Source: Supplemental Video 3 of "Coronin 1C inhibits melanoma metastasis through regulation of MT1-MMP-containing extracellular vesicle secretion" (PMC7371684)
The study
The authors delete Coronin 1C, an F-actin-binding protein, in a mouse model of Pten/Braf-driven melanoma, and use cell lines from it to test what the protein does in tumour growth, cell movement and spread.

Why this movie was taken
It is one of three matching movies comparing spheroids with no Coronin 1C (Null), near-endogenous levels (Rescue) or overexpression (OE). This one is OE: a clone of the Null mouse melanoma line re-expressing Coronin 1C-GFP at about twice the endogenous level or more. One multicellular spheroid, formed in a hanging drop, is embedded in a 3D gel of 1 mg/mL rat tail collagen. Single greyscale panel; a maximum intensity projection of confocal planes (51 planes across 200 µm). The cells carry TdTomato and Coronin 1C-GFP; which channel is shown is not stated. The clock runs from 00:00 to 15:18, read as hours:minutes, about 9.6 min per frame. The scale bar is unlabelled in the movie; bars on the matching figure stills are 100 µm.

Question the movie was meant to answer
Do cells of this line move from the spheroid into the surrounding collagen, and if so when, how fast and how far?

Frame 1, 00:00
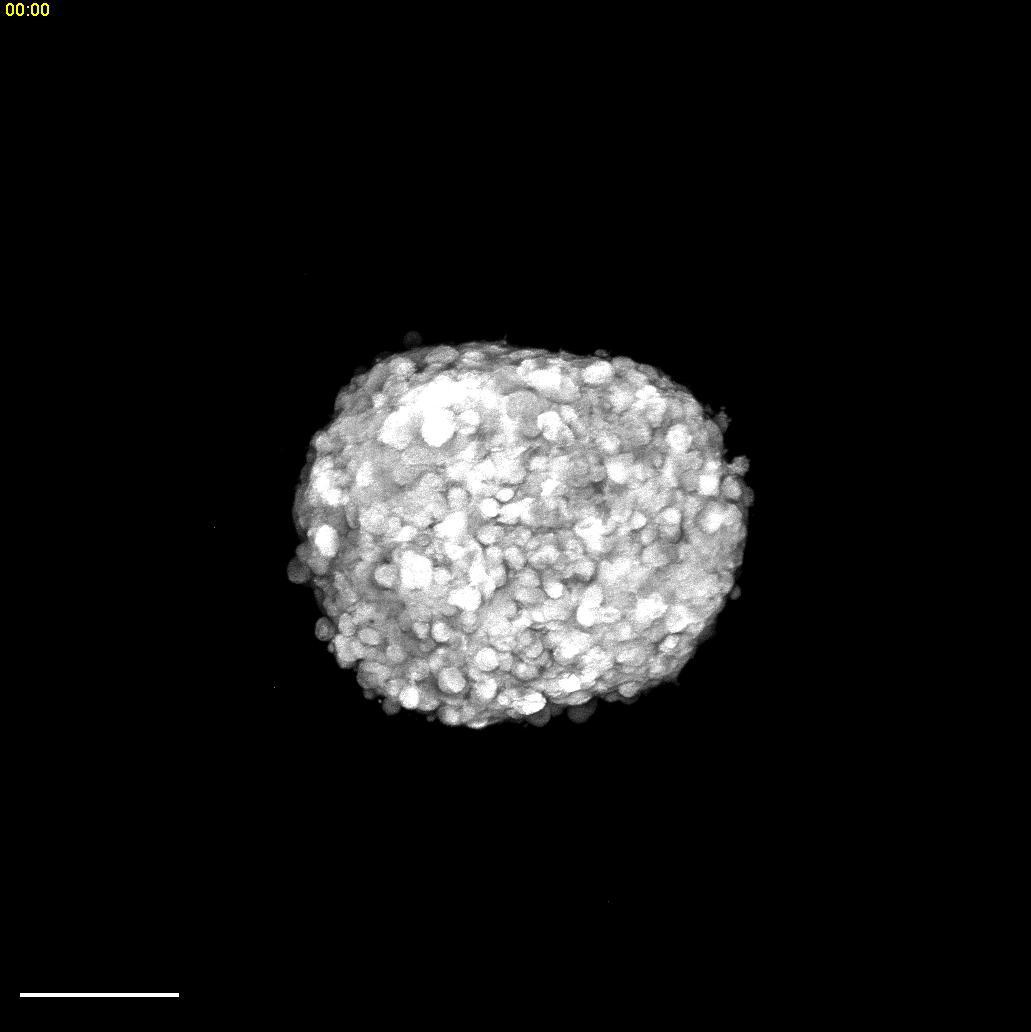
Melanoma cells gathered in a hanging drop have bound to one another into a compact spheroid, a small tumour stand-in now enclosed by fibrillar collagen I. To leave it, a cell must loosen its hold on its neighbours, push actin-driven protrusions between the fibres, grip them through integrins and pull its body forward, squeezing through pores or cutting them wider with proteases. Coronin 1C binds F-actin; in other cells it recruits an enzyme that takes branched Arp2/3 networks apart (PMC8193582) and recycles the protrusion signal Rac1 (PMC4505459), so extra protein could plausibly help or hinder invasion. The experiment asks whether these cells, carrying about twice the endogenous level or more, invade the gel, and how readily.

At 00:00 invasion has not visibly begun. The spheroid is roughly 290 by 245 µm if the bar is 100 µm, and its edge is smooth, with the surrounding collagen essentially free of cells. Most surface cells are rounded, about 15 µm across; some along the margin lie flattened, suggesting cohesion and surface tension. The few round cells bulging from the rim lack visible protrusions and are probably loosely attached rather than invading. Brightness differs between cells, probably reflecting uneven reporter expression and overlap in the projection, so it cannot be read as Coronin 1C level.

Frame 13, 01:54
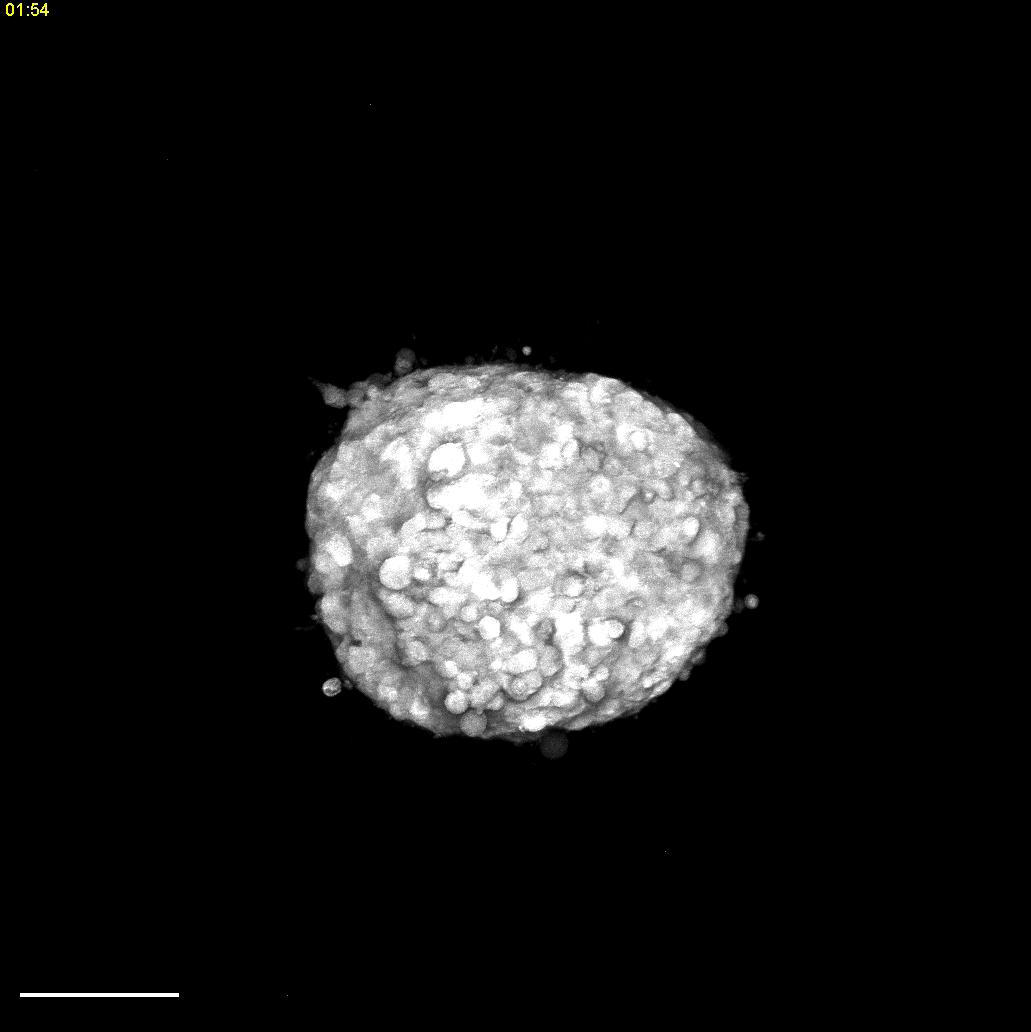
Melanoma cells at the spheroid surface have begun probing the collagen, and one site now looks like the start of invasion. A slender process appears at one shoulder by about 00:57 and lengthens by 01:16. By 01:54 a cell body sits just outside the rim behind a tapered, wispy tip, reaching roughly 25-35 µm into the gel, with rounded cells at its base. This order, protrusion before body, fits actin-driven extension, grip on fibres and then forward pull, though adhesion and force are not visible here. On the opposite flank, fine processes reach out around 01:16 but are much shorter by 01:35, so not every probe is sustained.

Most cells remain cohesive. The margin becomes smoother as rim cells flatten, probably through cell-cell adhesion and cortical tension. Surface cells also shift together, by about 20-25 µm in places, so slight rolling or gel settling may contribute. Isolated round cells beside the rim show no polarity and are probably shed or dying, not invading.

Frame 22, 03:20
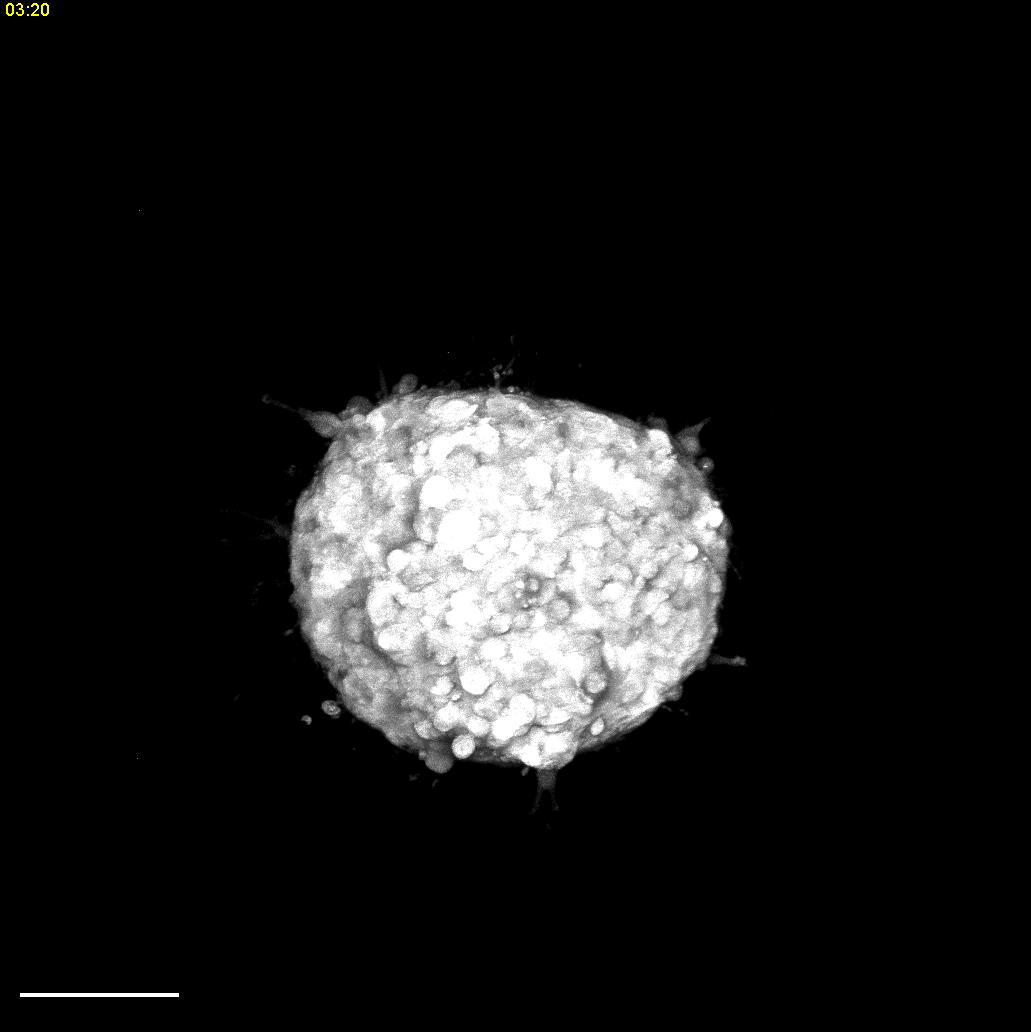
Melanoma cells all around the spheroid are now reaching into the collagen, so invasion is starting at several independent sites. At the first site, the shoulder cell extends a thin process from about 02:52, and by 03:20 its tip lies roughly 45-50 µm beyond the rim. Its body has barely advanced relative to the spheroid, so this is protrusion ahead of translocation. Probably the process must grip the fibres, and the rear loosen its cell-cell contacts, before the body can follow.

From about 02:52 to 03:20, other rim cells join: one sends out a forked, roughly 25-30 µm process, another tapers outward at the opposite shoulder, and fine processes appear on both flanks. The fork probably reflects competing actin-rich tips exploring different fibre paths. The hours-long delay may reflect adhesion building and matrix remodelling, neither visible here.

The spheroid moves about 20 µm as a whole without enlarging, so this drift is not invasion. No cell has clearly detached and migrated away.

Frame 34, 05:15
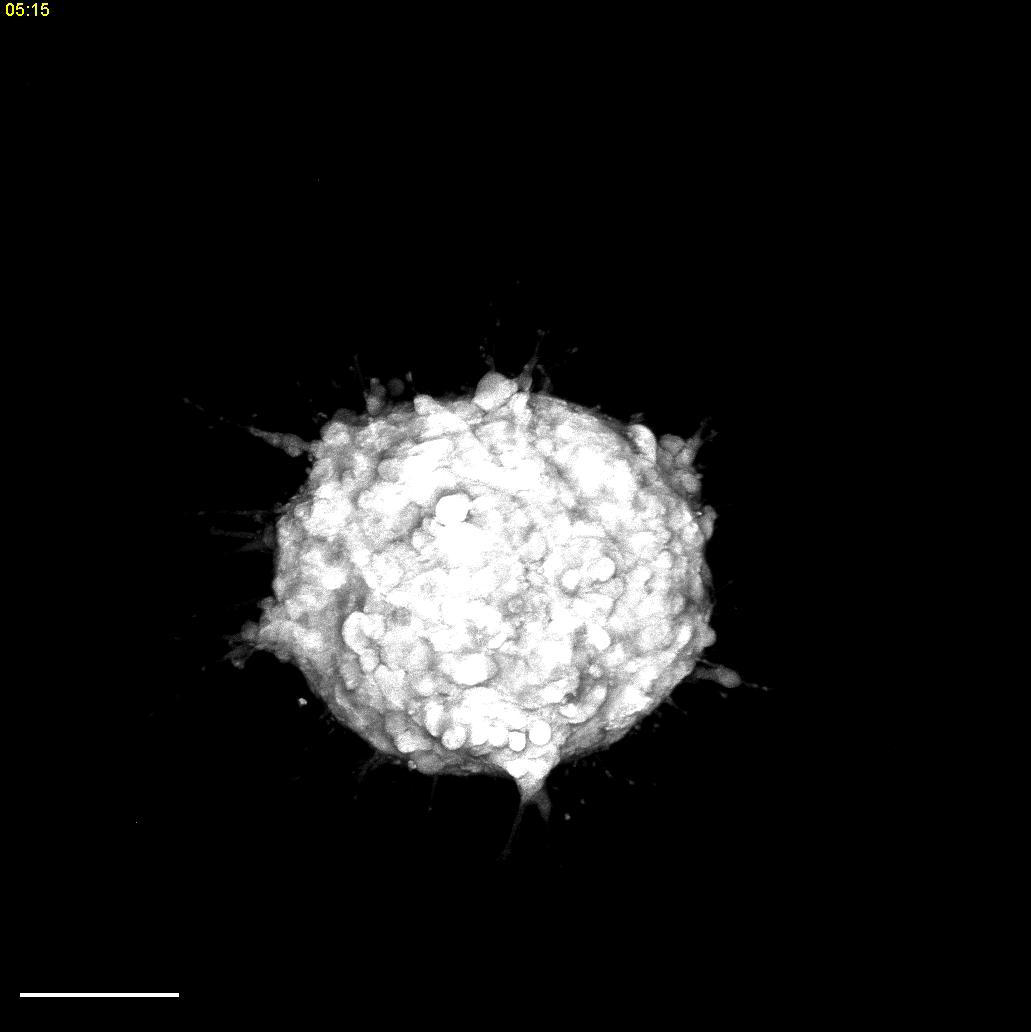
Invasion is passing from probing to body movement, as melanoma cells at several sites start to follow their processes into the collagen. On one flank a thin process lengthens by 03:59, and a swollen cell body then emerges along it. By 05:15 this body lies just outside the rim, still tethered by a narrow rear. At the top, a process reaches about 55 µm by 04:37, then shortens or fades as a rounded cell bulges out at its base. A similar sequence on the lower flank leaves a small group of cells protruding. This fits grip followed by actomyosin contraction, though neither is visible here.

The first shoulder cell's faint tip now reaches about 80 µm, but its body has gained only 10-15 µm relative to the drifting spheroid. At the bottom, rim cells form a cone behind a roughly 60 µm process, probably because tension passes through cell-cell contacts, or because followers use the leader's track. No cell has clearly broken free.

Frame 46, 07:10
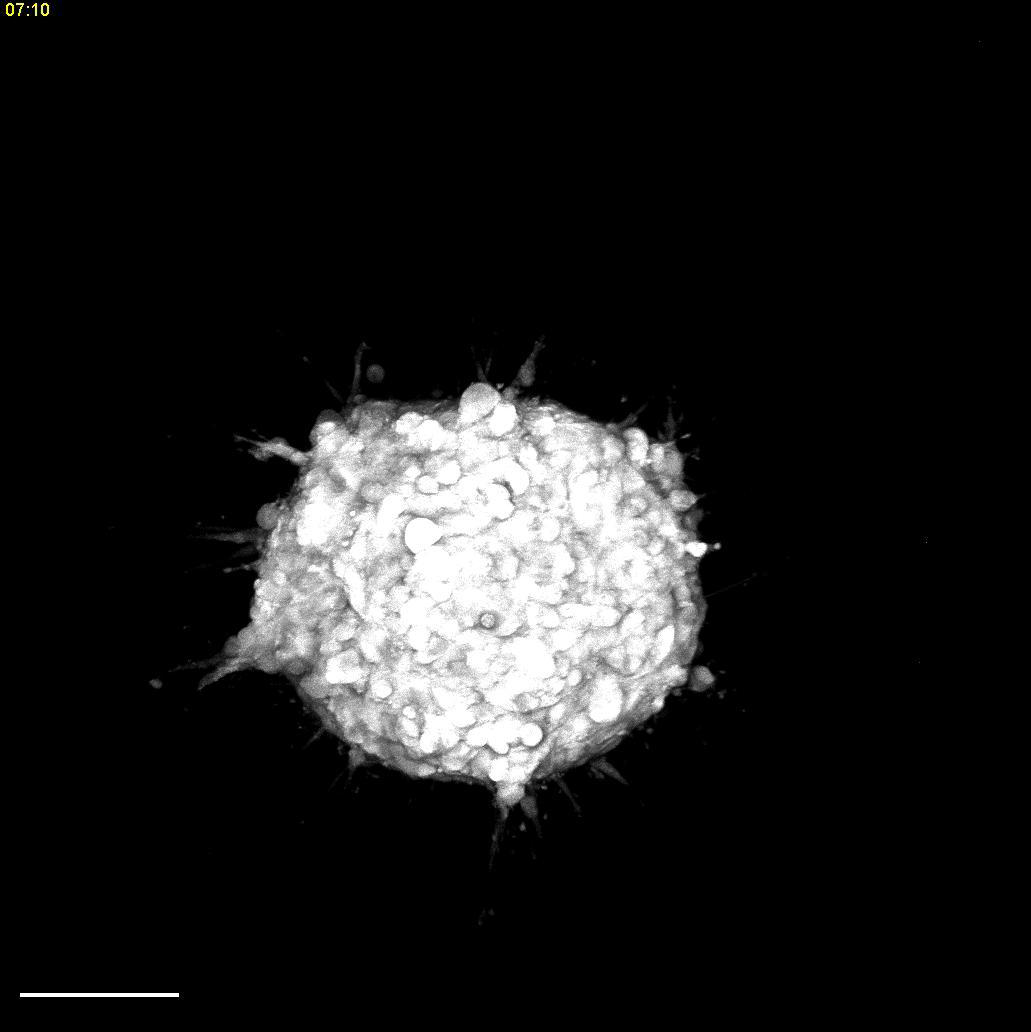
Melanoma cells are now cycling between advance and withdrawal, so pushing into the gel does not yet commit a cell to leaving. The flank cell whose body stood outside the rim at 05:15 gradually loses its outer process, rounds up and settles back against the spheroid by 07:10, so body entry was reversible for this cell. At the first shoulder the longest tips also shorten, from about 06:32, to roughly 45-50 µm. The thick, forked end there is at least two overlapping cells: by 07:10 a brighter, tapered cell lies alongside a dimmer one that has rounded, so a neighbour has probably entered the same stretch of gel as the front cell pulled back. Probably weak grip on the fibres lets contraction, or neighbour adhesion, draw these cells in.

Elsewhere advance is sustained. The bottom leader's faint tip reaches at least 80-85 µm by 06:13, though its follower cone stays short. On the lower flank, cells form a broad-based cone behind a longer process and the rim there bulges outward by roughly 8 µm beyond the whole-spheroid drift, suggesting collective pull, although surface cells also shift that way, so rolling may contribute. New short processes appear along the underside. No cell has clearly detached and migrated.

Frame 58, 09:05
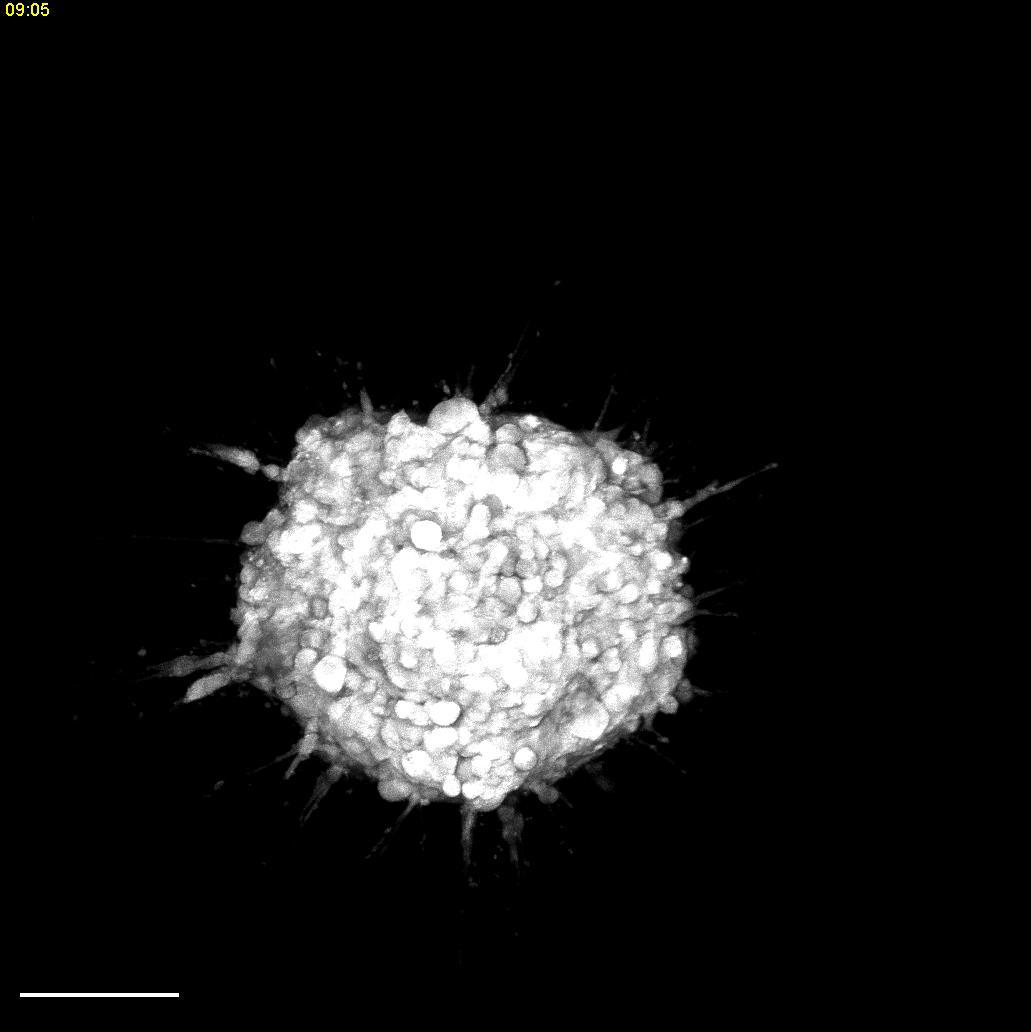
Melanoma cells are now leaving the rim as small groups, with bodies as well as processes standing in the collagen at several sites. At the first shoulder the front is again one tapered end, about 60 µm out, but behind it lie at least three overlapping cells: a dimmer one in front, a brighter swollen body wholly beyond the rim, and a small rounded cell, like a bead, between that body and the spheroid. Followers have therefore probably entered this track, and the narrow links between bodies suggest that cell-cell contacts still hold the group back.

On the lower flank, the broad cone resolves into two elongated cells side by side, their bodies outside the rim and the farther tip about 55 µm out. They probably share a track or remain adherent. On the opposite upper flank, a new process is evident by about 08:00 and reaches roughly 70 µm, thickening near its base. On the flank below the first shoulder, a hair-thin process also reaches at least 70 µm by 09:05 with no body yet in it, so protrusion runs far ahead of entry.

Advance is still uneven: the bottom cone flattens and its long tip shortens or fades, while thicker processes multiply along the underside. The spheroid drifts roughly 10 µm without clearly enlarging, and no cell has clearly detached.

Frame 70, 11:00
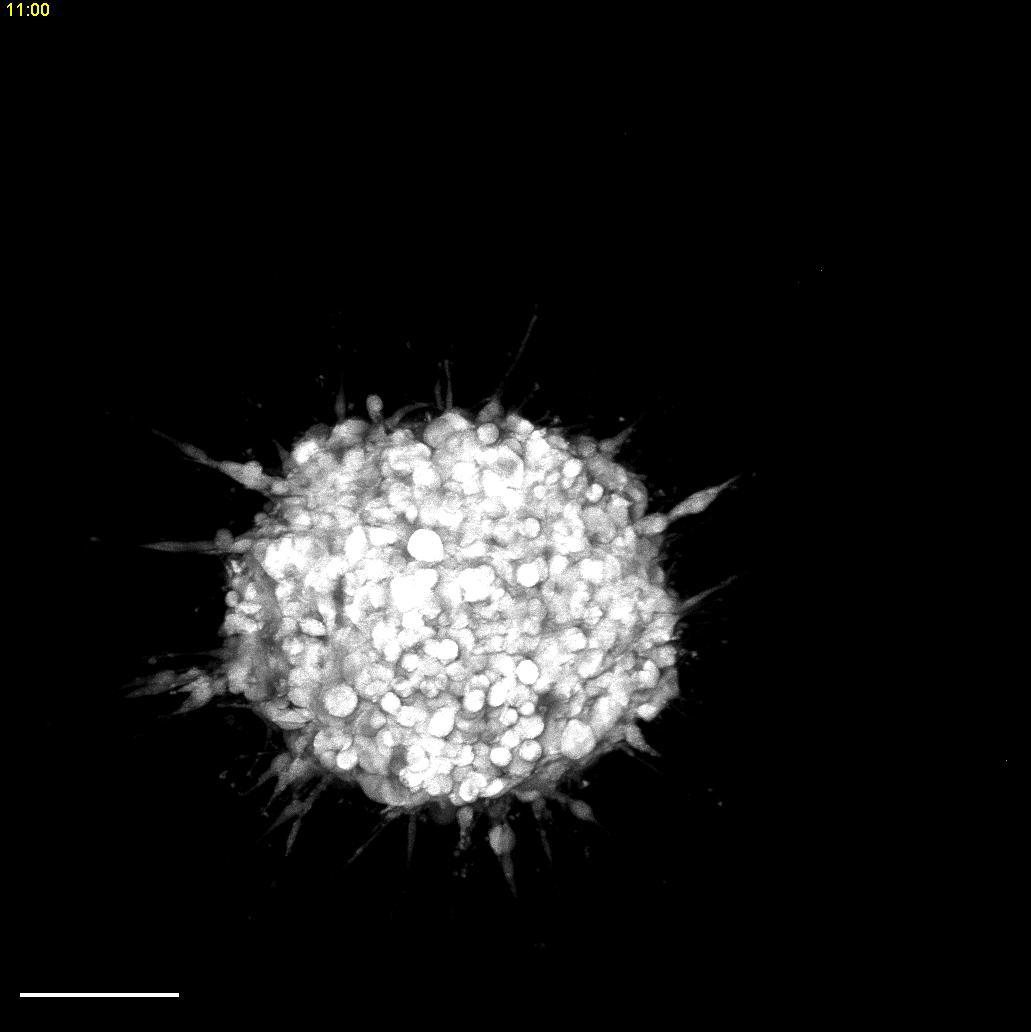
Melanoma cells are now moving into processes laid down earlier at many sites, but almost all remain joined to the spheroid. On the upper flank opposite the first shoulder, a thin process at 09:05 holds a spindle-shaped body wholly outside the rim by 11:00. Its tip is still about 70 µm out, so the body caught up while the front held, with a rounded cell at its base. Underneath, a body swells within its process from about 10:22 and sits roughly 25 µm out.

The first shoulder's group now stretches into a file. From about 10:12 the dimmer front cell draws ahead of the brighter one as a separate spindle-shaped body, about 50 µm out by 11:00, with its tip at 90 µm or more. It stays joined by a narrow link, while the brighter body and the small rounded cell stay near the rim. Leader and followers thus advance at different rates, and the contact between them may be what still limits escape. Below it, the hair-thin flank process keeps its reach of about 75 µm and broadens from about 10:00 as a cell feeds into its base.

The lower-flank pair stretches into a ragged file, its leader about 70 µm out at the tip. The spheroid drifts about 10 µm without enlarging. No cell has clearly detached, so invasion is still tethered and slow.

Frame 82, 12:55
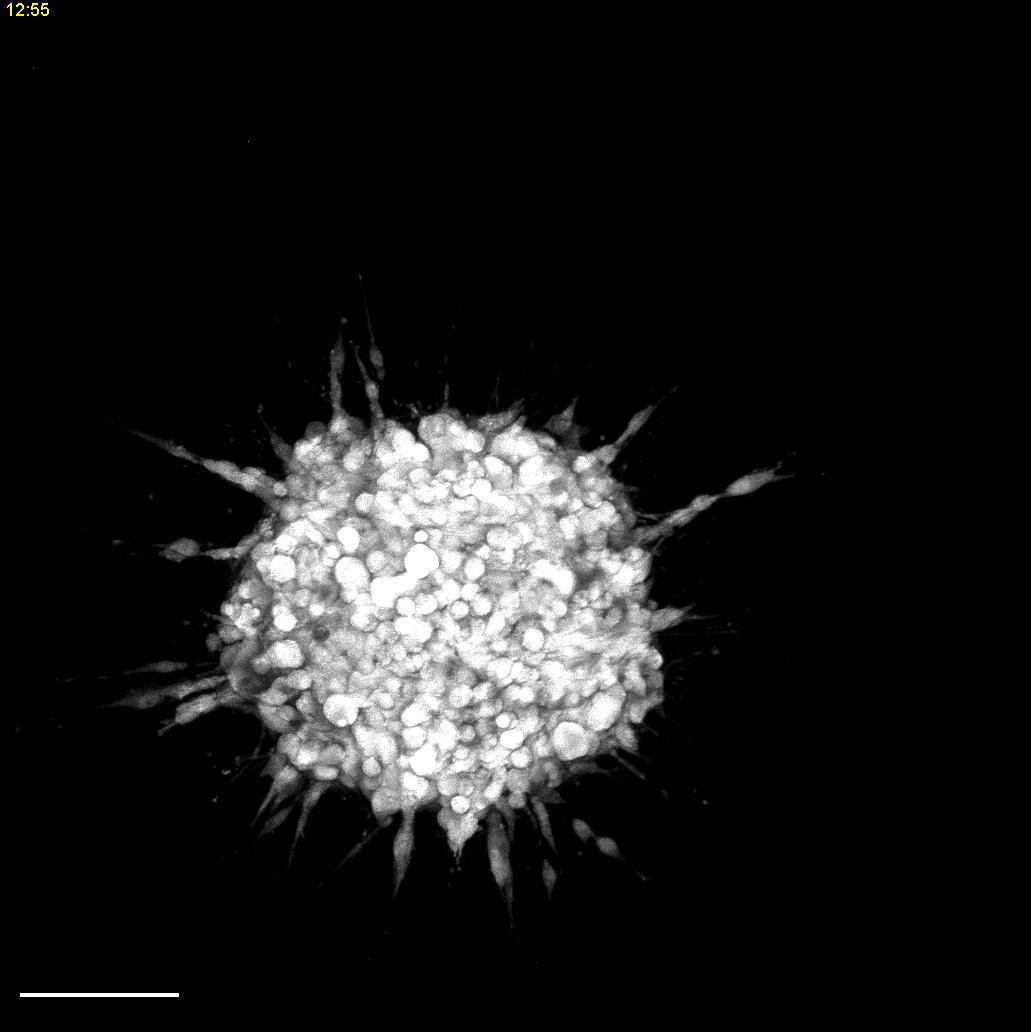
Melanoma cells are now translocating into the collagen faster, often in file, and the first are probably breaking free. On the upper flank opposite the first shoulder, the leading spindle-shaped body advances about 40 µm relative to the spheroid, its tip ending roughly 100 µm out. A second elongated body fills the track behind it, so this looks like leader and follower, perhaps with the leader widening the path or the two remaining adherent. The first shoulder's file also reaches about 105 µm or more, while on the flank nearby a body swells out along its process, roughly 35-40 µm from the rim.

At the top, where only short processes and a rounded cell stood at 11:00, cells emerge mostly after 11:38. One elongated column reaches about 60 µm. Beside it, two neighbouring cells leave almost together from about 12:17 but already point their processes along different paths; the faster one's tip is about 90 µm out. Entry is therefore quicker than at the earliest sites.

Below the spheroid, one spindle-shaped cell shows no visible link to the rim from about 12:17 and an adjoining pair from about 12:45, though tethers may be too faint to detect. Rear release thus seems possible here. Retraction persists: the long thin process at the top seen at 11:00 shortens and is lost.

